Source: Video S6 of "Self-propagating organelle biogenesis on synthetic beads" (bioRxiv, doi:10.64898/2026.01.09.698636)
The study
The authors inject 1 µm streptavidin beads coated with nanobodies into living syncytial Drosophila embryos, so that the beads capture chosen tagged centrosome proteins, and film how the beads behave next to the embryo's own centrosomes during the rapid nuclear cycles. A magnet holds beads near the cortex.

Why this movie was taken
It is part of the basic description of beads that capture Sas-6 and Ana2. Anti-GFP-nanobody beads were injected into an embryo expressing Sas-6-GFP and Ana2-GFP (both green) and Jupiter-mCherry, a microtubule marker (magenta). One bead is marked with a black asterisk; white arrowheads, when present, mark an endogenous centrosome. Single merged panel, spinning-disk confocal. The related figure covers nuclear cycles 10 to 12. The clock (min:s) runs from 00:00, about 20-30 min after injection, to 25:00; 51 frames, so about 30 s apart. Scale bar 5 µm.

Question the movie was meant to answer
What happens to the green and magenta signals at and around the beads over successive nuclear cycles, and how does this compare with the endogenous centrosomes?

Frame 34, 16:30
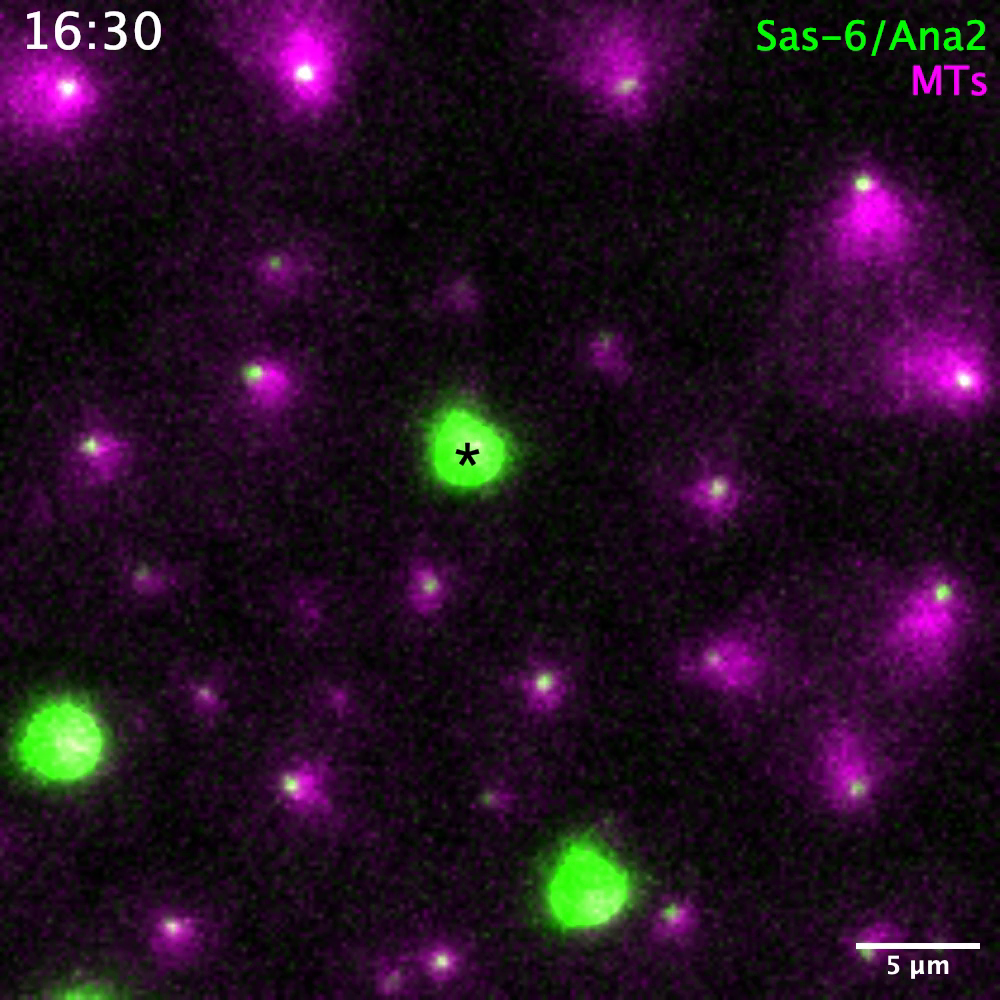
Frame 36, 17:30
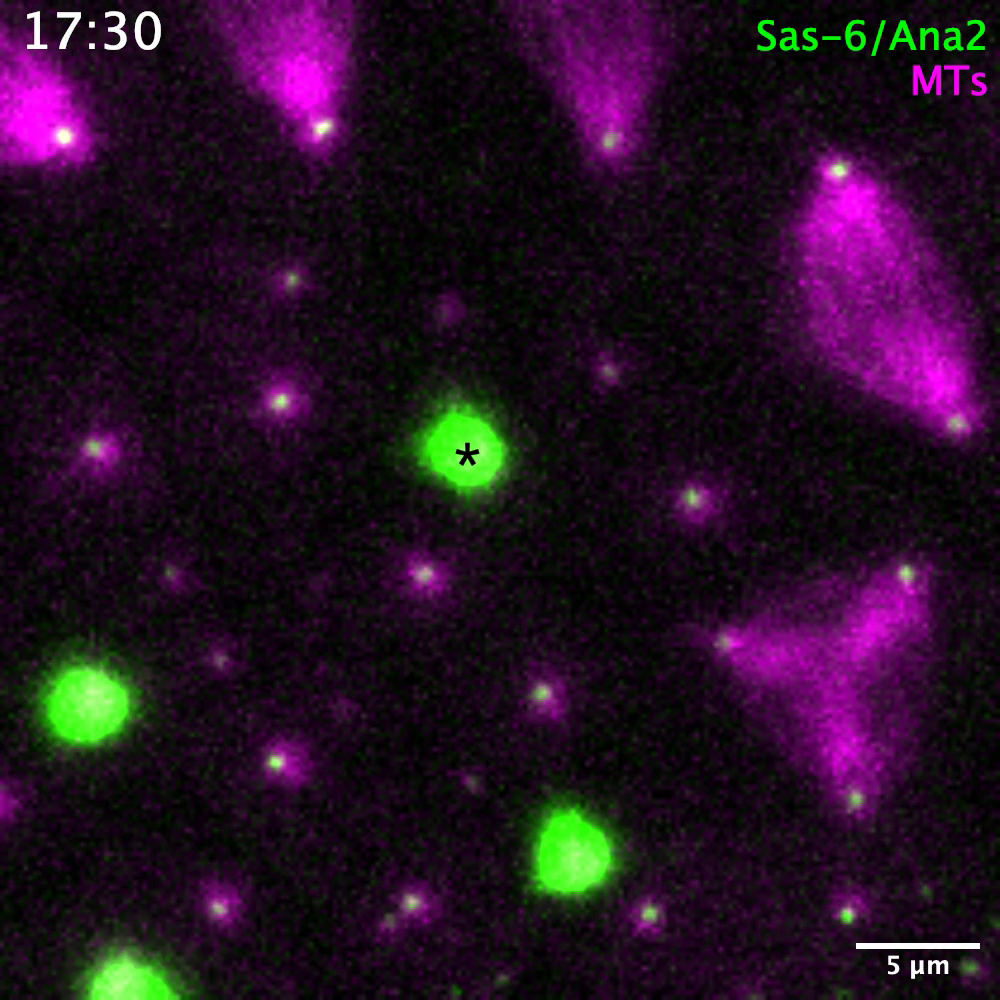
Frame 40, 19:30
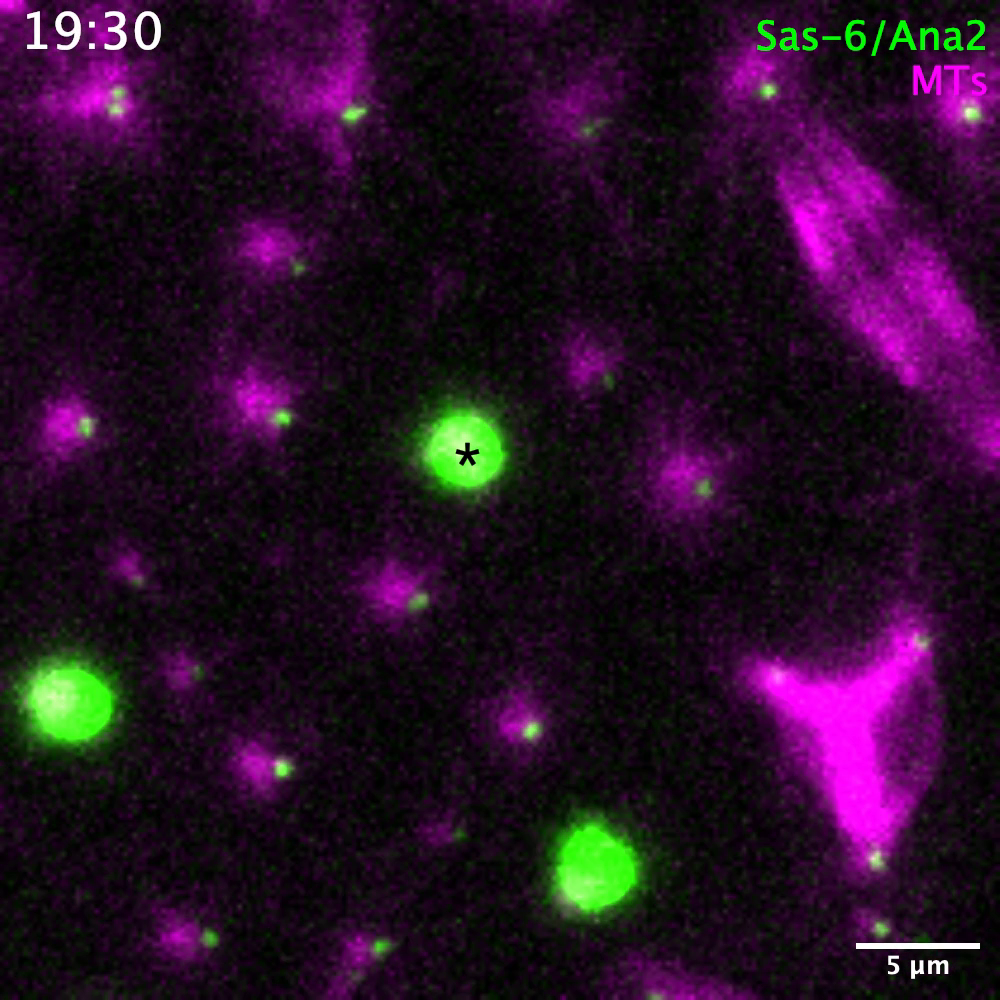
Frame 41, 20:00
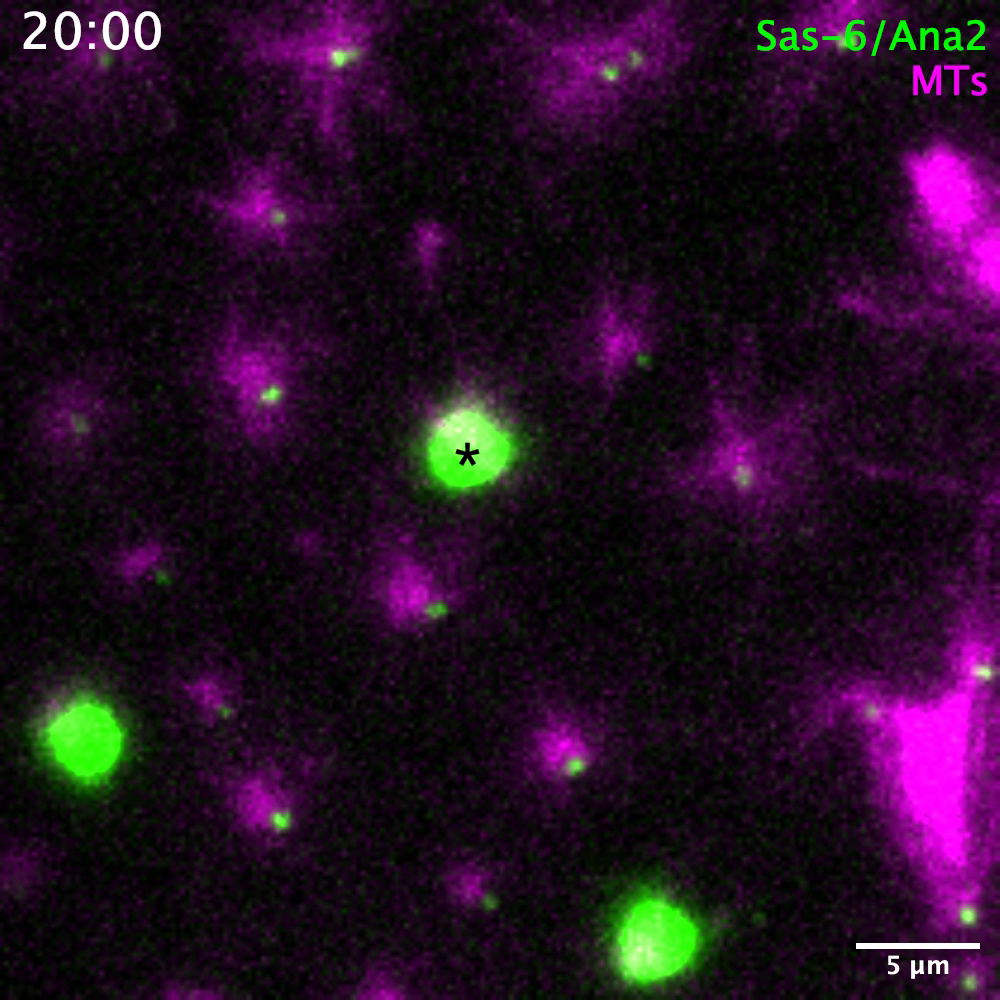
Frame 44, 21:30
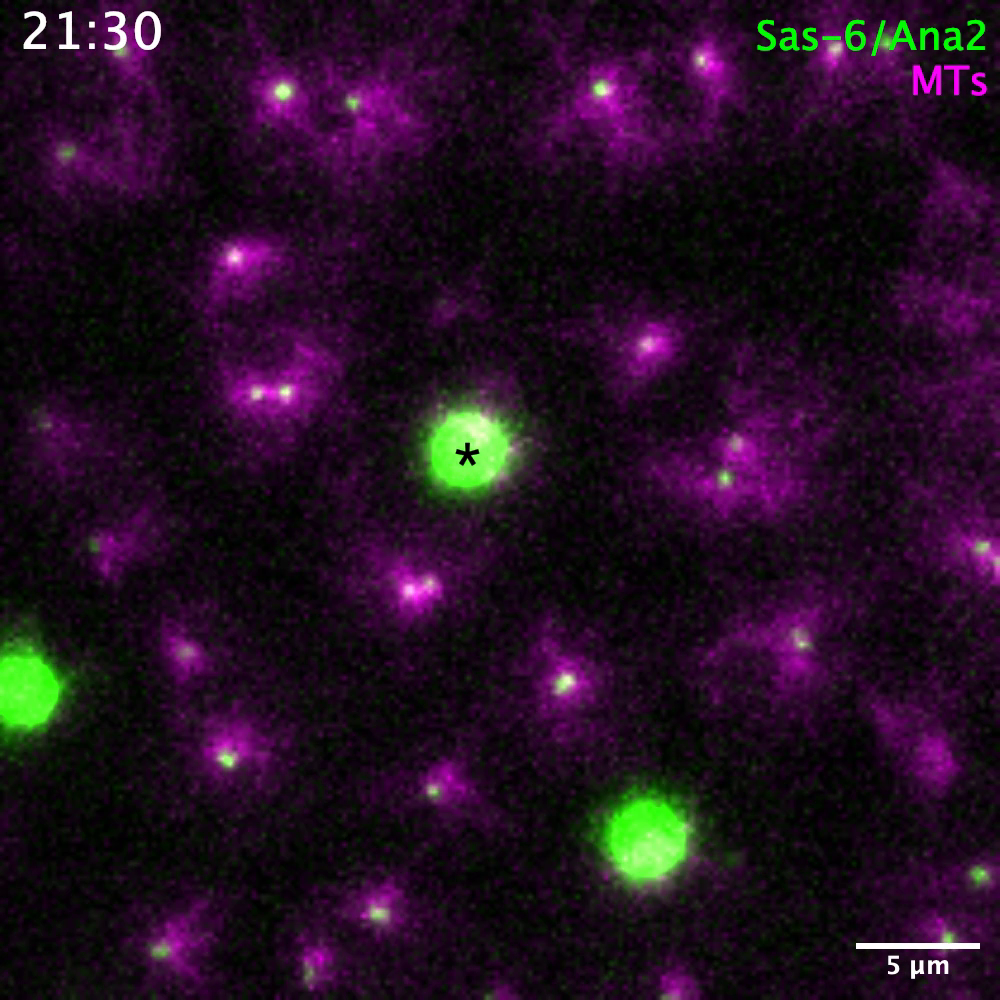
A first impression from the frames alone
A focus that left a bead enters a spindle as a third pole, approaches one endogenous pole, then swings away as the spindle resolves into a bipolar array. Seen: from 16:30 three Jupiter arms form, each tipped by a Sas-6/Ana2 point. The bead-derived tip closes from about 9.6 to 4.8 µm of the upper endogenous pole, the Y becomes a wedge, then a two-halved midzone (20:00-21:00), and the focus moves back out to about 8 µm. Resolution trails the neighbouring spindle by only 0.5-1 min. Inference: temporary pole clustering with little or no sustained checkpoint arrest. It also shows that bead-born bodies can act mechanically as poles.

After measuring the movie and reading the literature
Bead-born centrosome temporarily shares one side of a spindle
In a fly embryo, a centrosome-like particle that came off a synthetic bead became the third pole of a spindle, moved close to one natural pole and then separated from it again as the spindle came apart; the paper already shows this sequence for another particle, and only two of the six three-poled spindles examined did it clearly.

Chromosome fate, motors and the checkpoint cannot be tested in these movies, so what follows is about shape and position.

The event is real. A small Sas-6/Ana2 focus beside the lower-right bead is followed from a microtubule lump on that bead to the Y-shaped spindle. The other two poles are halves of one endogenous centrosome that split in frames 22–25. The third pole is therefore very likely a centrosome-like particle (CLiP).

From 16:30 each focus carries an arm. The CLiP closes on the upper pole from 9.6 to 4.8 µm by 20:00, while its distance to the lower pole barely changes until it reaches 9.1 µm. A focus outside the spindle shows dips of 13–15% over frames 34–39, against 34% for this pair; the last two steps lack that control. The Y becomes a wedge, then one main midzone bar with a faint side lobe near the CLiP. The asters then stand 8.1–8.6 µm apart. The neighbour is one frame ahead, which equals the sampling interval and may be the mitotic wave.

How general is it? Strong closure with reopening is seen in 2 of 6 tripolar mitoses: this one and the second mitosis of Video S8 (9.5 to 5.4, then 8.0 µm). Even there the route differs: the S8 CLiP first nears the other pole (9.3 to 6.4 µm) and switches around anaphase. The first S8 mitosis closes 25%, S9 23%, and S1, measured by hand, 18–30% on different sides. In S4 one endogenous pole approaches both its partner (33%) and the bead, so it is no clean pairing, and reopening could not be followed.

The best reading, for this spindle, is a pseudo-bipolar arrangement in which CLiP and centrosome share a side for about two minutes. 'Temporary pole clustering' describes the geometry; active clustering and passive folding cannot be told apart, and a small second midzone is not excluded. 'Little sustained arrest' fits but is weak evidence.

The paper already shows the event class. Figure 3E and Video S8 show a CLiP as third pole, a Y, then one midzone bar, and the text says CLiP poles behave like endogenous ones. Figure S3 skips these frames, and Figure 5A shows beads as poles of a bipolar spindle. Sas-6/Ana2 particles were known to form spindle poles (PMC7328145), and clustering has been tracked in human cells (PMC5748979). What is left is a distance curve for two mitoses: a small addition, worth repeating with a chromosome marker.

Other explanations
1. Projection overlap of a free CLiP on a bipolar spindle: about 3%. For: Methods describe Z-stacks turned into maximum projections. Against: an arm runs from C to the centre and the array bends.
2. Third pole is an endogenous centrosome: about 3%. Against: both endogenous poles come from one splitting centrosome and C traces to the bead; 30 s gaps leave small room for a swap.
3. Tripolar anaphase with one large and one small midzone: about 14%. For: side lobe. Needs histone label; cannot be run.
4. Passive folding of the Y (few fibres between C and U) rather than motor-driven clustering: cannot tell, about even. Needs Ncd or dynein perturbation; cannot be run.
5. Field contraction or drift: rejected for frames 34–39, not tested for 40–41.
6. The one-frame lag is a mitotic wave, not a checkpoint delay: cannot tell.

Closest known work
Nearest: the source preprint itself (text passages, Figs 3, S3, 5 opened), Fig. 3E and Video S8, same event class. Left as new: only the distances over time and the reopening, for two mitoses.
PMC7328145 (opened): injected Sas-6/Ana2 particles 'compete with the endogenous centrosomes to form mitotic spindle poles' in Drosophila embryos. Differs: particles from overexpression; no closing and reopening in the passages read.
PMC5748979 (opened): live tracking of extra centrosomes in human cells, slow search then directed motion starting at 7–8 µm, HSET-dependent. Differs: about 15 min, tested by knockdown.
PMC9910410 (opened): de novo MTOCs join spindles in D. ananassae, tripolar spindles occur; fixed material.
PMC1885955 (opened): extra centrioles can cluster at spindle poles in fly brain cells.
PMC6422193 (abstract only): transient multipolar spindles resolved by clustering in cancer cells.

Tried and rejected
A general rule that tripolar fly spindles close one side: rejected, 2 of 6 mitoses reach 40% closure. My first reading of S4 (endogenous pair closing opposite the bead) is withdrawn: that pole nears the bead as much as its partner, so it moves to the flank. S9 endogenous pair stays 9.6–10.8 µm up to frame 33. S1 measured by hand: sides shrink unequally, 18–30%, no lasting pair. Automatic linking of the S4 poles past frame 28 failed, so reopening there is untested. Field contraction rejected for frames 34–39 only. Red intensity as an anaphase clock limited by saturation. In S8 first mitosis the third pole is dim, so its position is less certain. Literature searches gave no closer fly-embryo paper; classic papers outside the open collection were not reachable.

